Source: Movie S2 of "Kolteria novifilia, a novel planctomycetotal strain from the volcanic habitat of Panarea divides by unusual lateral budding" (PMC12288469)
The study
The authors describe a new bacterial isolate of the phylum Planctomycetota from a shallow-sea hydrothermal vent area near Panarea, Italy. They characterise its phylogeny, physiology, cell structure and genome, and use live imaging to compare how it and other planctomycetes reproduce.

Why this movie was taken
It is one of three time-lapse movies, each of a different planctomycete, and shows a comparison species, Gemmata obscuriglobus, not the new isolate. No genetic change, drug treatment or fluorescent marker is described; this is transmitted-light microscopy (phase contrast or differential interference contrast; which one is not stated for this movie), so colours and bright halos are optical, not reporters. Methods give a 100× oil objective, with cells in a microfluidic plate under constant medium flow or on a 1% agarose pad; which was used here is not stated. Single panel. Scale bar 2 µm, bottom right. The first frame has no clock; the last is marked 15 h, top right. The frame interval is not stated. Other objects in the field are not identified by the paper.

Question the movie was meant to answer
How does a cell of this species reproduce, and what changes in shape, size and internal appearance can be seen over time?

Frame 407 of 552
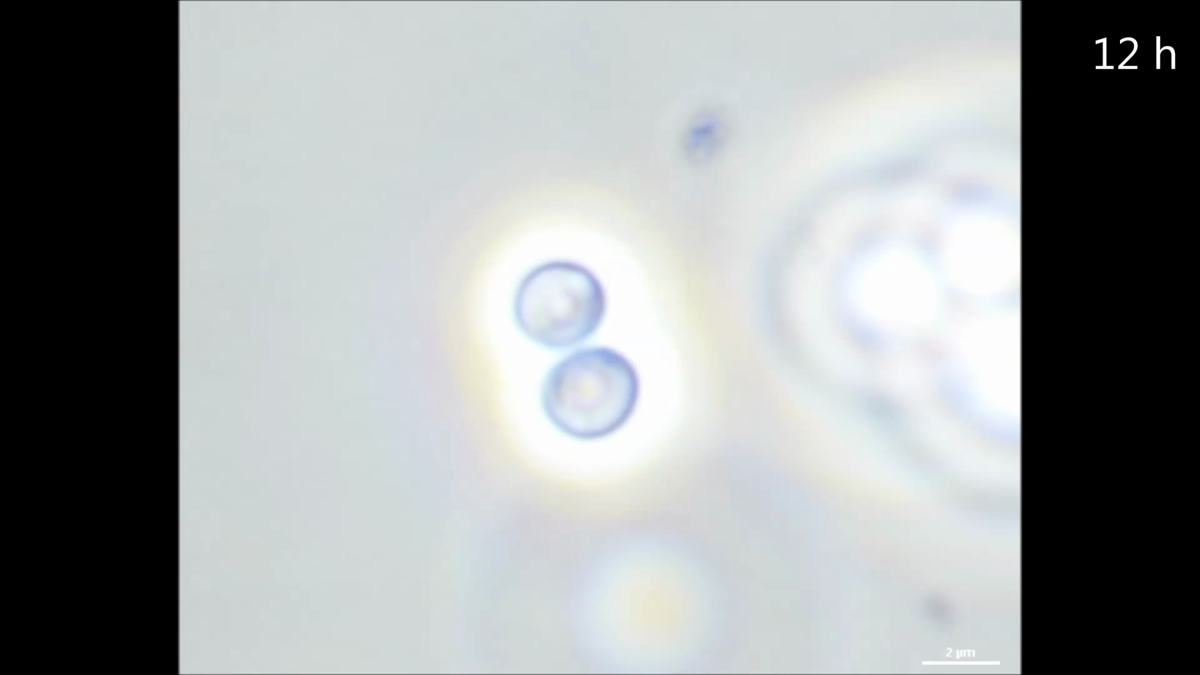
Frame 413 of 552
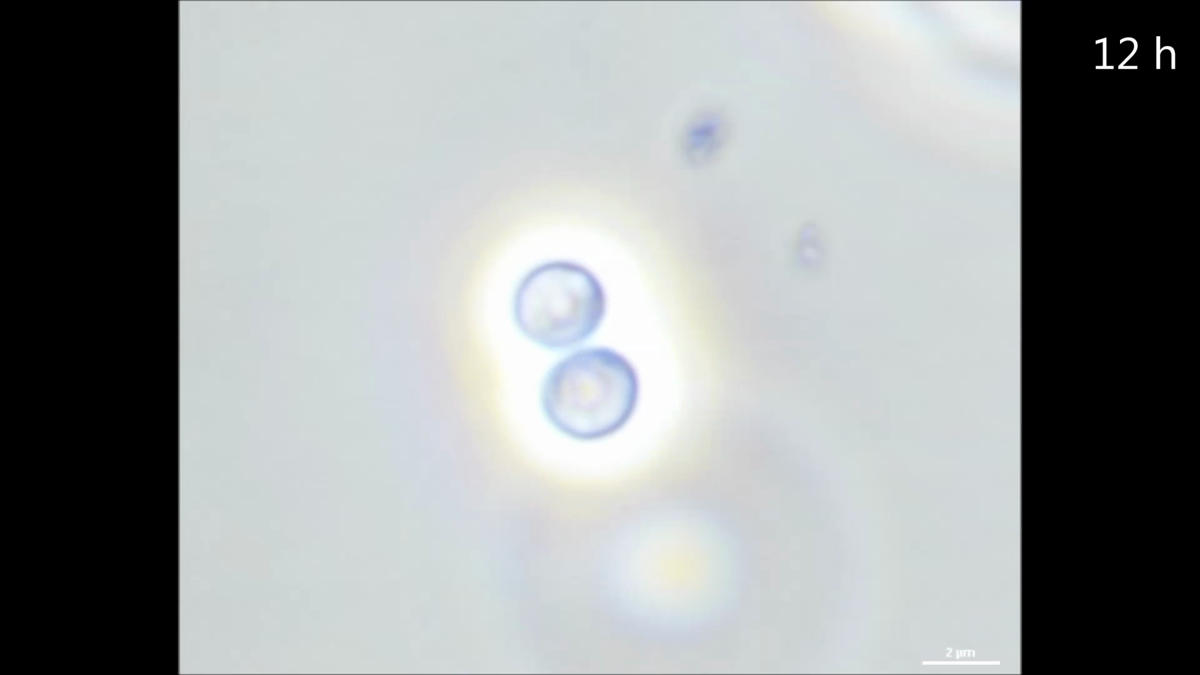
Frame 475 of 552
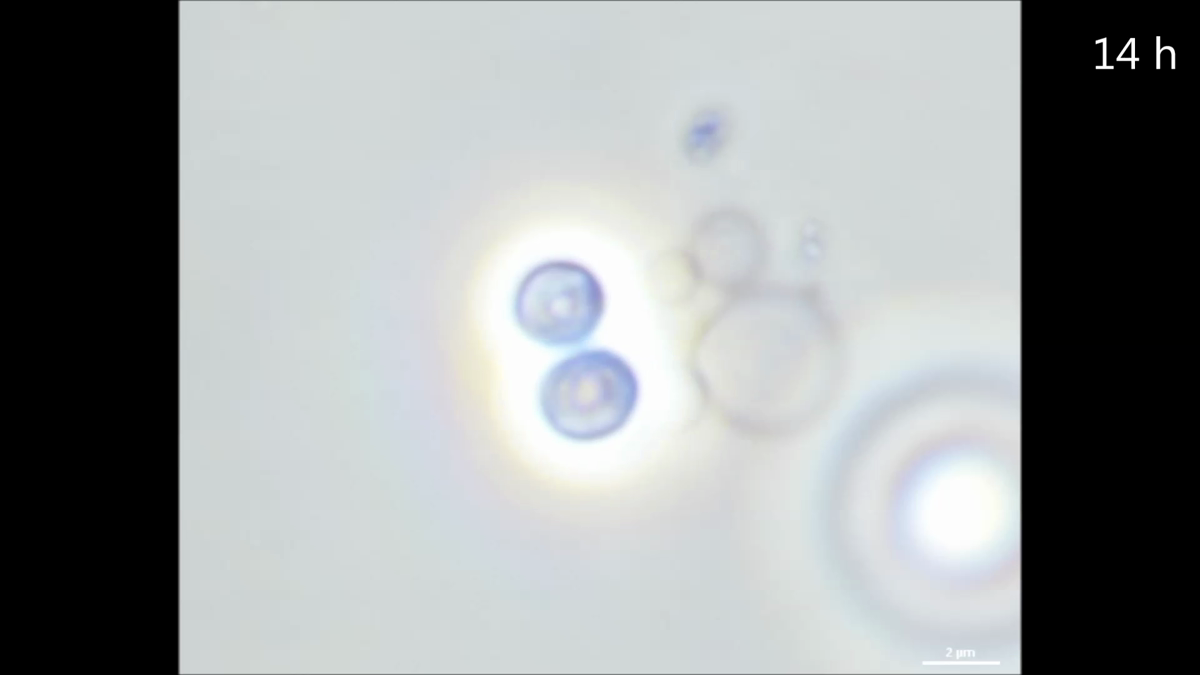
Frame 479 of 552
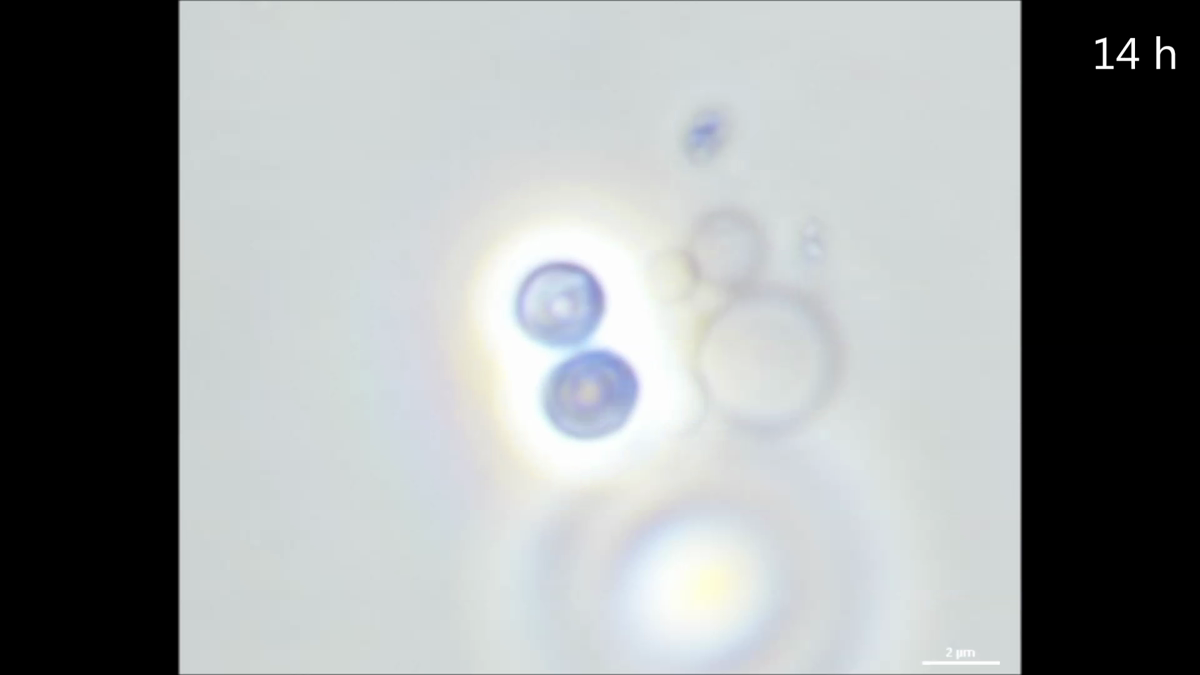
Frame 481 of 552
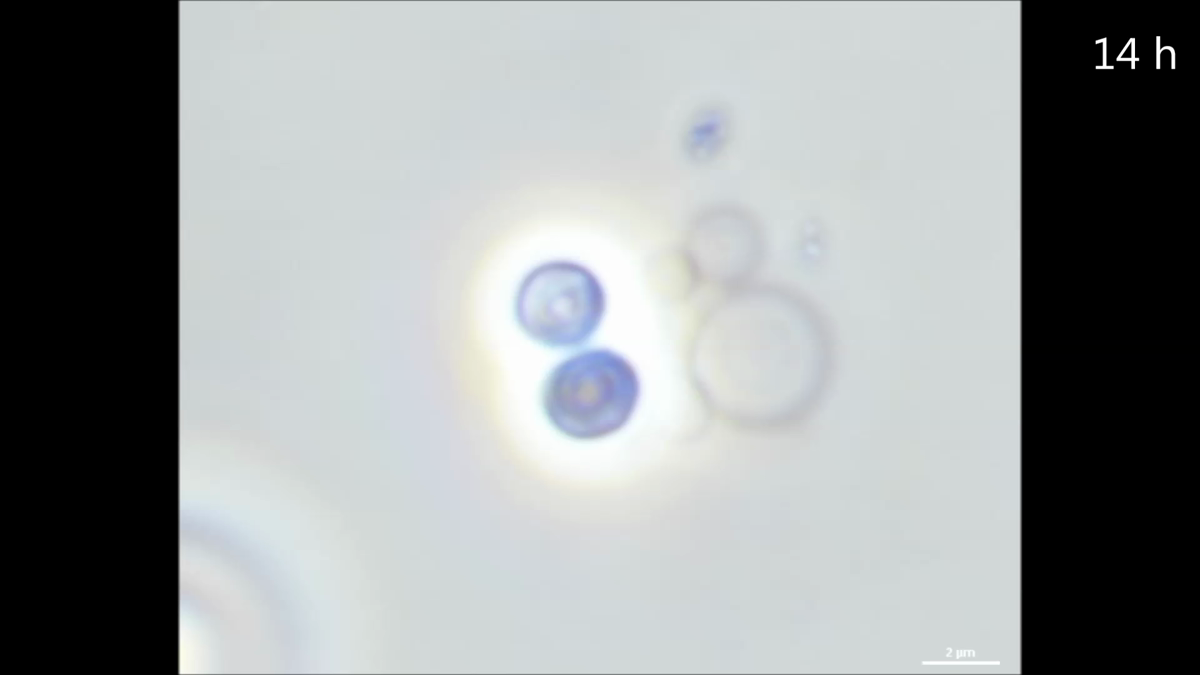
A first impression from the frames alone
Low-contrast spheres appear as both cells abruptly lose their paleness. Seen: after hours of paling, both cells darken between frames 456 and 472, while thin-rimmed, nearly transparent spheres now lie along one side of the pair. The notes place both changes in one step of about 5 min. The largest sphere is wider than either cell. Both cells keep whole outlines. Inference: (a) the cells shed outer membrane or fluid as large vesicles; (b) second-round buds hidden along the light path burst, leaving swollen ghosts and removing the optical thickness that made the cells pale; (c) a loose cluster of ghosts or vesicles drifted in and tilted or lowered the pair. Option (b) would link the second paling to the spheres, but no hidden bud was seen. Drifting clusters occur earlier in the movie, so (c) stays open. The background does not mention the spheres.

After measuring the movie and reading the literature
Ghost-like spheres appear as budding pair darkens
In one movie of one pair of attached Gemmata cells, both cells suddenly darken after hours of paling, and faint see-through spheres, one wider than either cell, appear beside them in the same five-minute step; whether the spheres came from the pair or drifted in is not settled.

What cannot be tested comes first. There is one pair, one event, no focus stack and no dye, and images are about five minutes apart. Where the spheres came from is therefore inferred.

The event is real. At frame 457 the field beside the pair is empty; at 460 two thin-rimmed spheres lie there. A rim score at that site stays below 1.1 in all 153 earlier images and at or above 2.0 in all 31 later ones. In the same image the mother darkens by 24 grey levels and the daughter by 23, against usual steps of 1-2; 12 and 11 more follow, and later the daughter alone drops by about 40. The halo shrinks. Debris and background hold steady, so a global focus or exposure jump is unlikely.

The movie offers a guide to paling. In the first division the mother pales to saturation, then a nearly grown bud slides from beneath her and she darkens. A bud stacked along the light path can thus make a cell pale. Afterwards both cells pale again for hours. The simplest linked reading is that hidden second-round bud material burst and left ghosts. Shedding by the cells themselves is nearly as likely.

Several measurements count against the hidden-bud reading. No bud is visible in either cell at 457, and the mother's outline widens far less than in round one. The nearly equal first drops do not suit two independent bursts. The largest sphere has about twice the surface of a daughter-sized sphere. Gemmata's folded inner membrane might supply it, but that is untested. The sphere enlarges clearly once, from about 2.9 to 3.4-3.6 µm, then shows no trend and wanders by up to 1 µm. Small spheres near the cells may merely be unmasked by the shrinking halo. Drift-in stays a serious rival: traffic is common in this movie, although the half-hour before the event is quiet and nothing is seen arriving.

The paper describes the first division only. Fig 5B, enlarged, ends with the attached pair and shows no spheres. Fig S3B is a single electron micrograph. Neither the division passages nor the supplement passages read mention the spheres. The nearest opened study reports drug-induced failed budding in this species, with bright inclusions and external debris. What remains new is an untreated pair, spheres wider than a cell and simultaneous darkening.

My verdict: a real, unreported single event. Release at the pair is favoured over drift-in, about two to one, without deciding between burst buds and shed membrane. Focus stacks through the second paling, with membrane and viability dyes, would decide.

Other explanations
(a) Cells shed membrane and dense material, no hidden bud: about 28%. For: both outlines contract slightly, and the daughter's later drop comes with more contraction; paling could be growth, as the daughter's radius rises from 36.6 to 50 px. Against: rim position depends partly on contrast; no bleb is caught joined to a cell; the sphere exceeds one cell's envelope area.
(c) Ghosts or vesicles drifted in and changed the pair's height, tilt or surroundings: about 30%. For: by a loose detector, passing objects or shifts mark 82 of 184 images (some of these are stage shifts or the spheres themselves), clusters cross within 5 min, the sphere moves, and the radius change could be a height change. Against: nothing is seen entering in 454-460, the preceding half-hour is quiet, cell centres move only about 2 px with the debris, and darkening comes in at least three steps.
(d) Global focus, exposure or splice artefact: about 3%. Against: stable background and debris, continuous clock.
(e) Medium or pressure change alone: about 2%; as a trigger of (a) or of a bud burst it would suit the equal drops, but no record exists.

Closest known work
Nearest: PMC6606645 (opened, passages): phase-contrast time-lapse of G. obscuriglobus with terbinafine; phase-bright inclusions, apparent failed budding, premature release of a phase-bright bud, external debris. Same: species, method, bright state with budding trouble, material outside. Differs and left as new: no drug here, transparent spheres wider than a cell, both cells darkening in the same 5 min.
PMC2656463 (opened, passages): untreated G. obscuriglobus budding, about 12 h; mothers rebud and daughters start their own cycle. Makes a second round plausible; no bursting or spheres in the passages read.
PMC3660258 (opened, passages): extensive inner-membrane sheets; possible membrane source; fixed cells.
PMC4834629 (opened, passages): explosive lysis in Pseudomonas leaves membrane vesicles; there the lysing cell is destroyed.
PMC3869158 (not opened, search extract only): some E. coli lose cytoplasmic GFP after a turgor burst yet remain phase dark.

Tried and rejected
Misplaced first cell masks were discarded and remeasured; only whole-region halo areas are kept from a check. Laplacian debris focus was too flat to be useful. A second-round crescent or sliding bud was looked for at 457-484: none. Steady swelling of the sphere over many images is rejected: only the first enlargement exceeds the fit spread. New cell-side spheres as proof of release is withdrawn, since halo shrinkage may unmask them. Daughter shrinkage as proof of volume loss is rejected, since the edge depends on contrast. An entry path for the spheres was looked for and not found, but a 5-min gap cannot exclude one. No comparable spheres in sampled, contrast-stretched frames of the other two movies.

